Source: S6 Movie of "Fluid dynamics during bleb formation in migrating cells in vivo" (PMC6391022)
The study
The authors film primordial germ cells inside living zebrafish embryos to ask where the material that fills a bleb (a rounded protrusion of the plasma membrane) comes from. They measure cell volume, map cytoplasmic motion and test the role of aquaporin water channels.

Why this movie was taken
It shows one germ cell in the "tumbling phase", when these cells lack polarity; a companion movie shows a polarized migrating cell. The embryo is transgenic, with mCherry on the germ cell plasma membrane (red), and was injected with mRNA to express GFP in the germ cell cytoplasm (grey). Overlaid arrows are computed from the GFP signal by the BioFlow software: they point in the direction of estimated flow, with colour giving speed from blue (low) to red (high; about 0.7 µm/s in the related figure). Spinning-disk confocal, single panel, one frame every 2 s; the printed clock runs from 00:00 to 01:34 (min:s). Scale bar 5 µm.

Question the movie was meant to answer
How does the cytoplasm move inside an unpolarized germ cell over time, and how does this relate to changes in the cell's outline?

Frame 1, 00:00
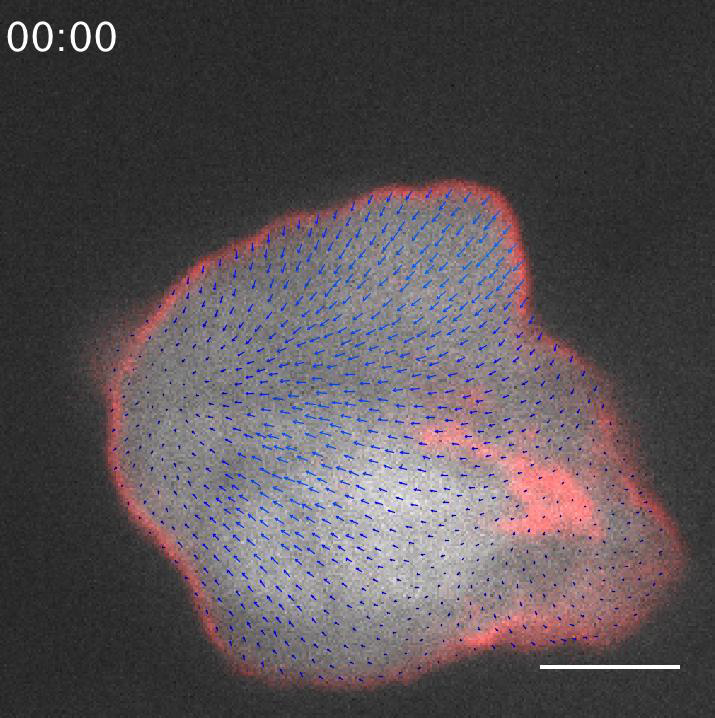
This is a zebrafish primordial germ cell inside a living embryo, about 20 µm across, bounded by an mCherry-labelled plasma membrane and filled with GFP-containing cytoplasm. Beneath the membrane, a contractile actomyosin cortex keeps the cytoplasm under pressure. From other work, a bleb starts where the membrane detaches from the cortex or the cortex breaks, and it retracts once a new cortex assembles and contracts. Migrating germ cells bleb mainly at their front, whereas tumbling cells lack a stable front and bleb in varying directions. The experiment asks whether cytoplasm moving within the cell accounts for these shape changes; water entering through aquaporins is the alternative source of bleb volume.

The cell is already irregular, with a broad lobe at the top and a tapered corner at the lower right. Cytoplasm is leaving the upper lobe obliquely, while material from the lower body also moves toward the left flank, where the streams converge and slow. All of this flow is in the slow range, and the lower-right corner is nearly still. The lobe may therefore be a retracting bleb, though one frame cannot show its edge moving. Blurred membrane outside the left flank hints at a protrusion out of focus, which could receive some of this flow. The brighter GFP region is probably the nucleus, and the internal mCherry patch probably internal membrane.

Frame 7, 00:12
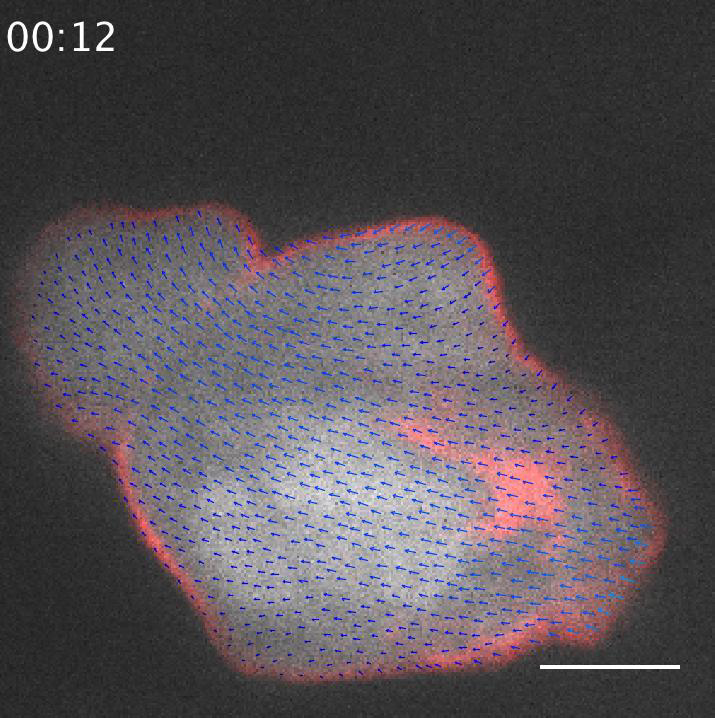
The cell inflates a large new bleb on its upper left flank while drawing in its upper lobe, so cytoplasm leaving one part of the cell could supply another. The earlier suspicions hold: the blurred membrane was an emerging bleb, and the lobe is retracting, its edge sinking by about 1 µm. The bleb expands fastest over the first 8 s, then its tip nearly stops as its neck broadens to about 8 µm. The mCherry rim across the neck is broken into fragments already by 00:02, probably as membrane detachment spreads from a neighbouring plane into this one.

Outflow from the lobe is strongest first; flow through the neck then strengthens. The formerly still lower-right corner joins in from about 00:04, edging inward by about 0.7 µm, and by 00:12 the lobe's outflow has turned toward the bleb. The presumed nucleus and internal membrane shift about 1 µm the same way, suggesting bulk movement, probably driven by cortical contraction and lower resistance at the bleb. The cell's cross-section grows only about 3%, so losses nearly match gains here, but one optical plane cannot exclude some water entry or material from other planes.

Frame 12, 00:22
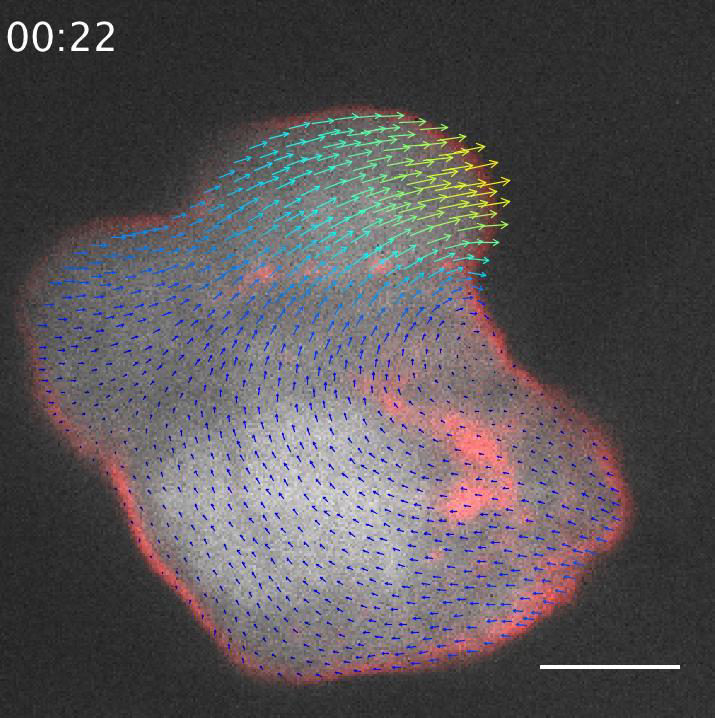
The cell opens its next bleb in the notch between the left bleb and the retracting upper lobe. The bleb is first a faint, unfocused bulge in the notch at 00:14, then a dome that lifts the lobe's roof by about 3 µm in 2 s and a little over 4 µm in all. In other cells, blebs start readily at such concave membrane, where membrane tension pulls outward (PMC9337749). Cytoplasm accelerates from the lower right toward the notch at 00:14, then turns sharply outward into the dome, fastest near its tip. The edge rises at about 1.5 µm/s, beyond the roughly 0.7 µm/s top of the related speed scale, so the arrows probably underestimate this step.

mCherry fragments remain across the bleb's base, along the old cell edge. In cultured cells, similar signals at bleb bases are membrane invaginations formed during expansion, beside leftover cortex (PMC13213987); that would fit here, though cortex is unlabelled.

Flow is slow by 00:18, and the lobe's right shoulder keeps sinking until 00:20. At 00:22 flow surges sideways and the dome absorbs that shoulder, perhaps because more membrane has detached. The lower-right corner draws in by 1–2 µm, and the upper part of the left bleb flows toward the new one. Redistribution could supply much of the volume, but the cross-section grows by about 6%, so some probably comes from other planes.

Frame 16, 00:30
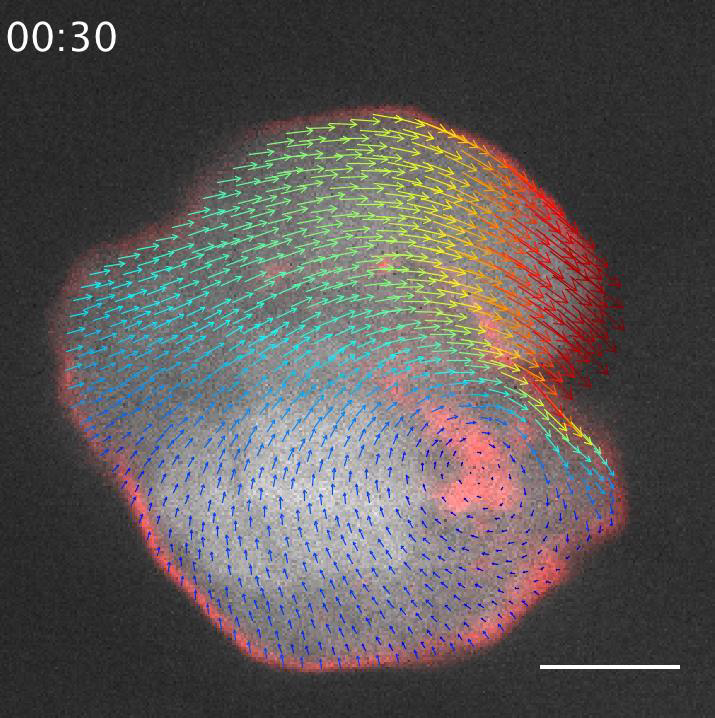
The cell extends the upper bleb sideways rather than starting a new one, driving its leading edge about 4 µm along the right flank while the left bleb retracts by just over 1 µm. The advance is uneven: the bleb's neck stays almost fixed until 00:26, when the front also slows to about 0.5 µm per frame interval, then the neck jumps roughly 2 µm down the flank by 00:28. Flow at the front reaches the top of the speed range (about 0.7 µm/s) by 00:30. Left-bleb outflow strengthens in step and crosses the whole upper cell, so this bleb, filled earlier, is now probably a source, squeezed by its reassembled cortex.

A strip of mCherry now lies between the bleb and the cell body, where the flank used to be. It is probably flank membrane folded inward beneath the advancing bleb. That fits detachment spreading sideways from the existing bleb's edge, with attached membrane at the neck yielding abruptly.

The lower-right corner nearly stops retracting, and the presumed nucleus barely moves before drifting upward late. The apparent swirl around the internal membrane may partly reflect smoothing of the flow estimate.

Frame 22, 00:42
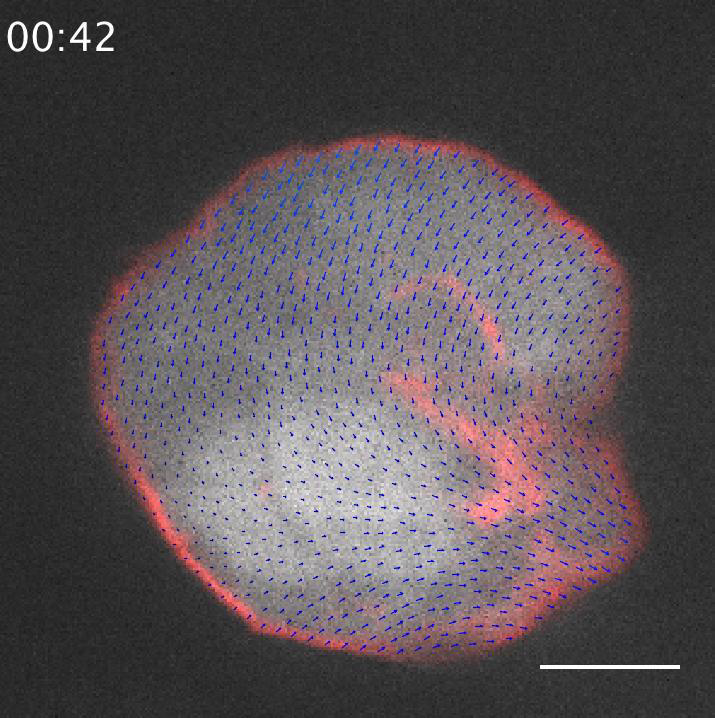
The cell stops inflating the upper bleb and begins emptying it, shifting cytoplasm toward the lower-right corner. Flow drops from the top of the range to slow within 2 s as the bleb tip nearly stalls and its underside closes over the neck, so filling probably ended once pressure evened out or detachment stopped spreading. Drainage comes later: flow turns downward over several seconds, and by 00:42 it is fastest under the roof, which has sunk about 1 µm. The roof's mCherry rim is also sharper, perhaps from membrane bunching up. This fits a rebuilt cortex contracting, though that is unlabelled.

The left flank draws in by more than 1 µm, and its notch with the upper bleb smooths out. Meanwhile the corner, formerly a source, becomes a receiver: flow toward it strengthens around 00:38 and it pushes out nearly 1 µm, with the presumed nucleus and internal membrane shifting the same way. The corner's gain is much smaller than the losses elsewhere, since the cell's cross-section falls by about 6%; some cytoplasm probably moves to other planes, and slight whole-cell movement may contribute. The mCherry strip persists as an arc inside the bleb, so it is not cleared quickly.

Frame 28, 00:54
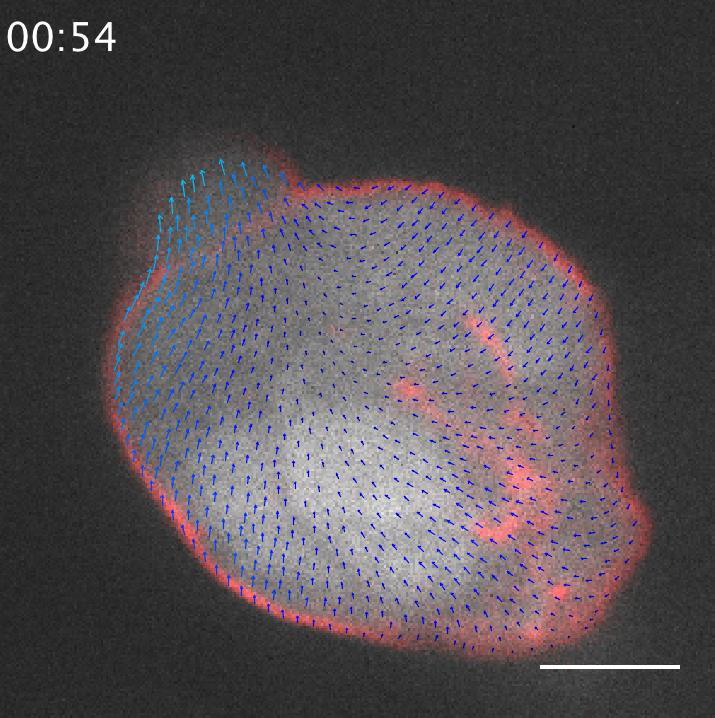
The cell empties its upper bleb and then opens a new one on the upper left, near the smoothed notch between its two earlier blebs. The roof sinks by another 1.5 µm or so, and by 00:52 the fastest drainage has spread to the upper right flank, as expected if cortex is contracting across the old bleb. Until about 00:48, much of this cytoplasm heads for the lower-right corner, whose underside fills out.

Flow toward the corner fades by 00:50. At 00:52 cytoplasm converges on the cell's middle from every side, and the cross-section is at its smallest, about 13% below its value at 00:30. Cytoplasm cannot pile up there, so it is probably leaving this plane. A faint haze already lies outside the upper left edge, suggesting that the new bleb starts above or below.

Between 00:52 and 00:54 the bleb enters the plane, reaching 2–3 µm, and cytoplasm streams up the left flank into it, fastest at its front. A faint mCherry line along the former edge again suggests membrane lifting off the cortex. Because drainage precedes the bleb, contraction elsewhere may have raised the pressure, with a local weak spot setting the site.

The mCherry strip in the old bleb shortens as that bleb drains, as invaginations at bleb bases do during retraction in cultured cells (PMC13213987), though drift out of focus could also shorten it.

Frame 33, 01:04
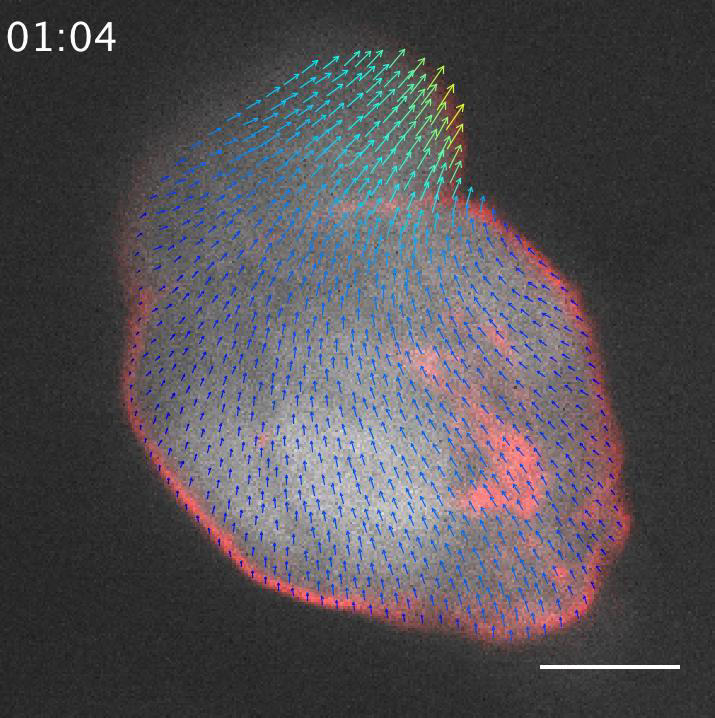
The cell enlarges the upper-left bleb into its largest single protrusion so far, drawing cytoplasm from nearly the whole visible cell. Over 10 s the dome rises roughly 3.5 µm and its right edge travels about 6 µm across the old roof. That advance, about 0.6 µm/s, resembles the fast flow at the front, as expected if cytoplasm fills the space as membrane detaches. A fresh mCherry line marks the former roof beneath the advancing edge while fading farther left, consistent with membrane folded inward at the moving bleb base and then dispersing.

Supply is recruited in sequence: the left flank feeds the bleb first, then by 01:00–01:02 the upper-right region, previously draining inward, reverses toward it. By 01:04 filling concentrates at the right front and slows on the left. The lower-right corner and underside retract 0.5–0.7 µm, while the internal membrane shifts about 1 µm and the presumed nucleus about 1.5 µm toward the bleb, so the cell's contents move up with the fluid. This favours redistribution, probably driven by contraction elsewhere. The cross-section still grows by about 4%, and much of the dome is blurred, so material from other planes probably contributes. The left neck also smooths into the flank.

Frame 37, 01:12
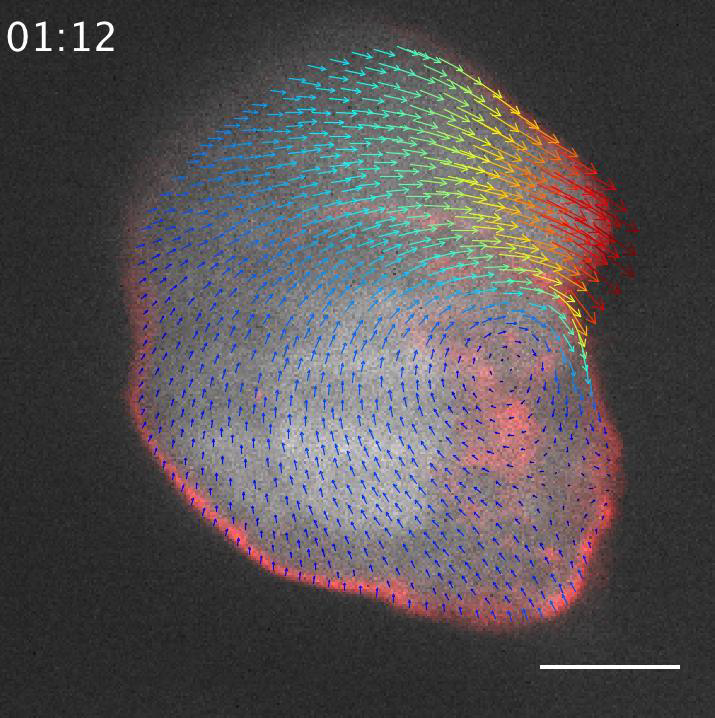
The cell spreads its existing bleb around the upper right flank, first steadily and then in a surge. From 01:04 to 01:10 the front advances about 4 µm sideways at a nearly constant 0.5–0.6 µm/s, although flow through the dome weakens after 01:06 until only its tip still fills. The bleb's neck slows, moving only about 0.7 µm between 01:08 and 01:10. By 01:12 flow surges to the top of the range, the front moves at 0.8 µm/s or more and the neck advances nearly 2 µm. The neck also hesitated and then jumped in the earlier upper bleb, so attached membrane there probably resists, then gives way abruptly.

The surge draws cytoplasm across the whole dome and up from the cell body. The lower edge and lower-right corner retract by about 0.5 µm, while the internal membrane and presumed nucleus move over 1 µm toward the bleb. This favours redistribution, although upward movement of the whole cell body would look similar.

The mCherry line marking the old roof persists. As the bleb covers more of the flank, new mCherry patches appear along the flank's former position, probably membrane folded in beneath the advancing neck. The swirl beneath the neck may be return flow or smoothing of the estimate.

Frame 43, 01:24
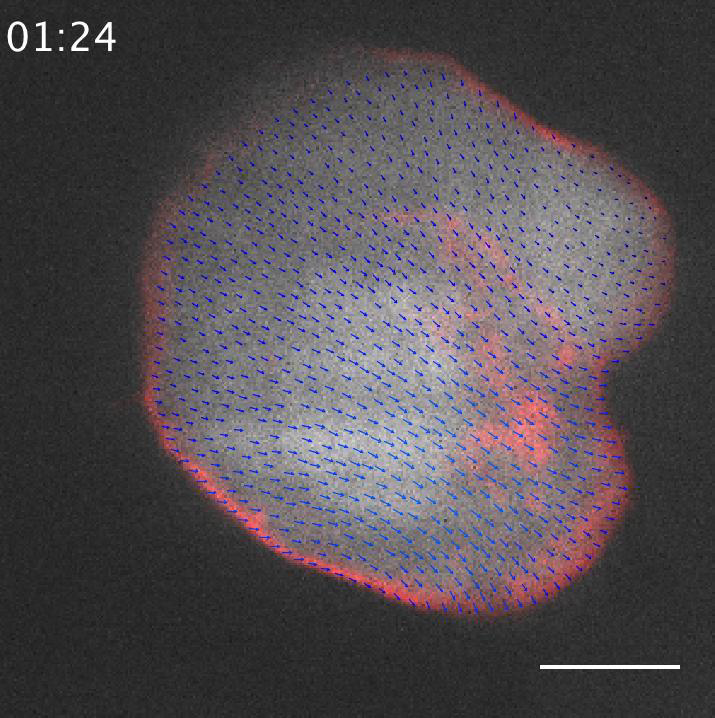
The cell finishes filling the right-flank bleb, then redirects its cytoplasm toward the lower-right corner. The bleb front advances roughly 2 µm by 01:16, while flow falls from the top of the range to slow within 4 s. The front then nearly stalls above a sharp cleft almost 2 µm deep, probably where membrane is still attached to cortex. The bleb's GFP is brighter and more even than the older upper region, as expected if mostly fluid cytosol, with few organelles, entered; the older region's blur may exaggerate the difference.

The lower edge keeps drawing in, by about 0.8 µm, until 01:20. By 01:22 flow leads away from the roof, and by 01:24 it is fastest in the lower body. The roof sinks by a little under 1 µm, the left flank draws in about 0.5 µm, and the corner begins to round outward, again turning from source to receiver. The upper-right rim sharpens, which fits contraction by rebuilt cortex, though the internal membrane and presumed nucleus shift the same way, leaving room for whole-cell movement.

A continuous mCherry strip now runs from the old roof to the cleft, following the former flank. It is probably flank membrane folded in beneath the bleb.

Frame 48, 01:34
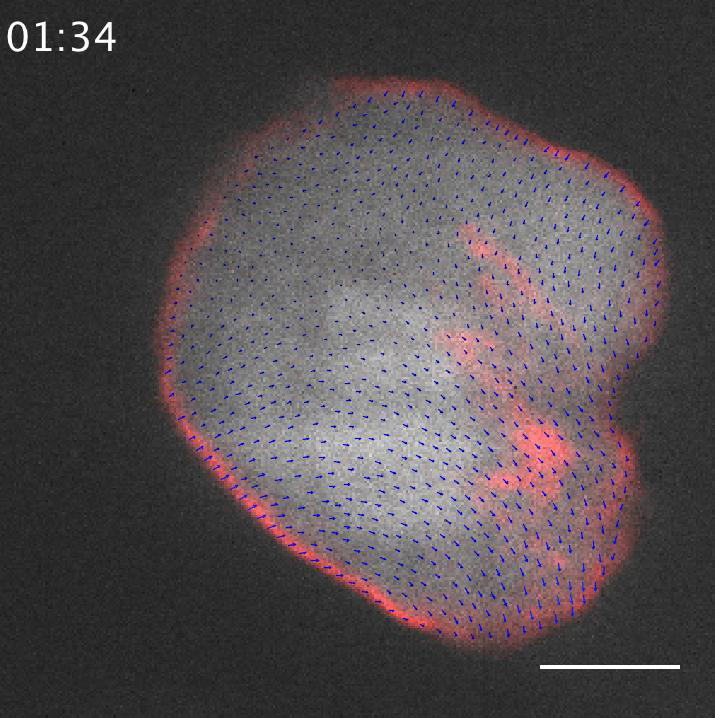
The cell shifts slowly toward its lower-right pole while its upper half draws in, without opening a new bleb. The roof sinks about 1 µm and the lower pole advances just over 1 µm, but the internal membrane moves the same distance and the presumed nucleus most of it, so the cell's length hardly changes. Much of this ~0.1 µm/s motion is therefore probably whole-cell movement, within the cell or imposed by surrounding tissue. Some redistribution remains likely: the left and lower-left edges draw in by about 0.5 µm and the right-flank bleb's shoulder sinks about 1 µm while its tip pulls in only slightly, narrowing the cell by nearly 1 µm. The pole shows no sudden expansion or fresh mCherry line behind its edge, so its membrane probably stays attached to cortex.

Flow through the lower body weakens, then turns toward the pole's tip around 01:32; by 01:34 it is slow everywhere. The cleft grows shallower, the right bleb's GFP blends with the body, probably through mixing, and the mCherry strip shortens at both ends, through clearance or loss of focus.

Across the movie, cytoplasm repeatedly leaves retracting regions for expanding ones, with changing direction. This supports redistribution in an unpolarized cell, though one plane cannot exclude water entry.

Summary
The germ cell behaves like a pressurized bag of cytoplasm: where membrane yields, cytoplasm flows in, and regions that later retract give it back. Contraction and rebuilding of the cortex probably drive this cycle, but neither is labelled.

At 00:00–00:12 the upper lobe drains as a left bleb fills. A second bleb opens at 00:14–00:16 from the notch between them, absorbs the lobe by 00:22 and spreads along the right flank until about 00:30, while the left bleb retracts. By 00:42 this bleb is emptying toward the lower-right corner. At 00:52 cytoplasm converges on the cell's middle and the cross-section is smallest, probably as material leaves the plane. A new upper-left bleb enters the plane at 00:54, draws cytoplasm from most of the visible cell by 01:04, and surges around the right flank at 01:12, with flow near 0.7 µm/s. Filling ends around 01:16. The roof then sinks as the lower-right pole advances until 01:34, partly by whole-cell movement and without a visible new bleb. mCherry strips often mark former cell edges, probably as membrane folded in at bleb bases.

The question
Cytoplasm moves in brief streams that repeatedly change direction, running toward expanding edges and away from retracting ones. The movie shows this clearly: flow enters blebs at 00:16, 00:22, 00:54 and 01:12, usually fastest near the advancing front, and leaves retracting regions at 00:00 and 00:42. No single flow axis persists, as expected in an unpolarized cell.

It answers only partly whether flow causes the shape changes. Flow and edge movement mostly change together within the 2 s frame interval, and the arrows are estimates from one plane; the sudden rise at 00:16, at about 1.5 µm/s, probably outruns them. Source regions shrink as blebs grow, which favours redistribution, but the books do not balance in this plane: the cross-section rises about 11% by 00:32, falls about 13% by 00:52 and rises again by 01:16. Cytoplasm passing between planes would explain this, since other work finds that blebbing cells keep their volume (PMC9337749), but water entry cannot be excluded here without volume measurements.

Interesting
1. Bleb necks hesitate, then jump about 2 µm (00:26–00:28 and 01:10–01:12), with flow peaking as or soon after they move. The bleb front slows the first time but keeps advancing the second. Strong membrane–cortex attachments at the neck may hold, then fail. I am moderately confident in the pattern, less in the cause. Faster imaging with labelled actin and ezrin, plus altered ezrin activity, would test it.

2. The major visible blebs arise on the upper half, two of them at or near a notch between earlier protrusions, while the lower-left edge, beside the presumed nucleus, forms none. Concave membrane is known to favour blebbing in other cells (PMC9337749); hidden polarity, attachment, the nucleus or neighbouring tissue could also bias the site. Confidence is low from one plane of one cell over 94 s. Mapping bleb sites and curvature in 3D across many tumbling cells, with nucleus and cortex labelled, would test this.

3. Strips of mCherry persist inside blebs for tens of seconds, and the first shortens as its bleb drains. In cultured cells, similar signals are invaginations that form at the bleb base during expansion and disappear during retraction (PMC13213987). Their persistence is fairly clear, their identity here uncertain. Volume imaging with actin and an extracellular dye would show whether the strips are folds open to the outside.

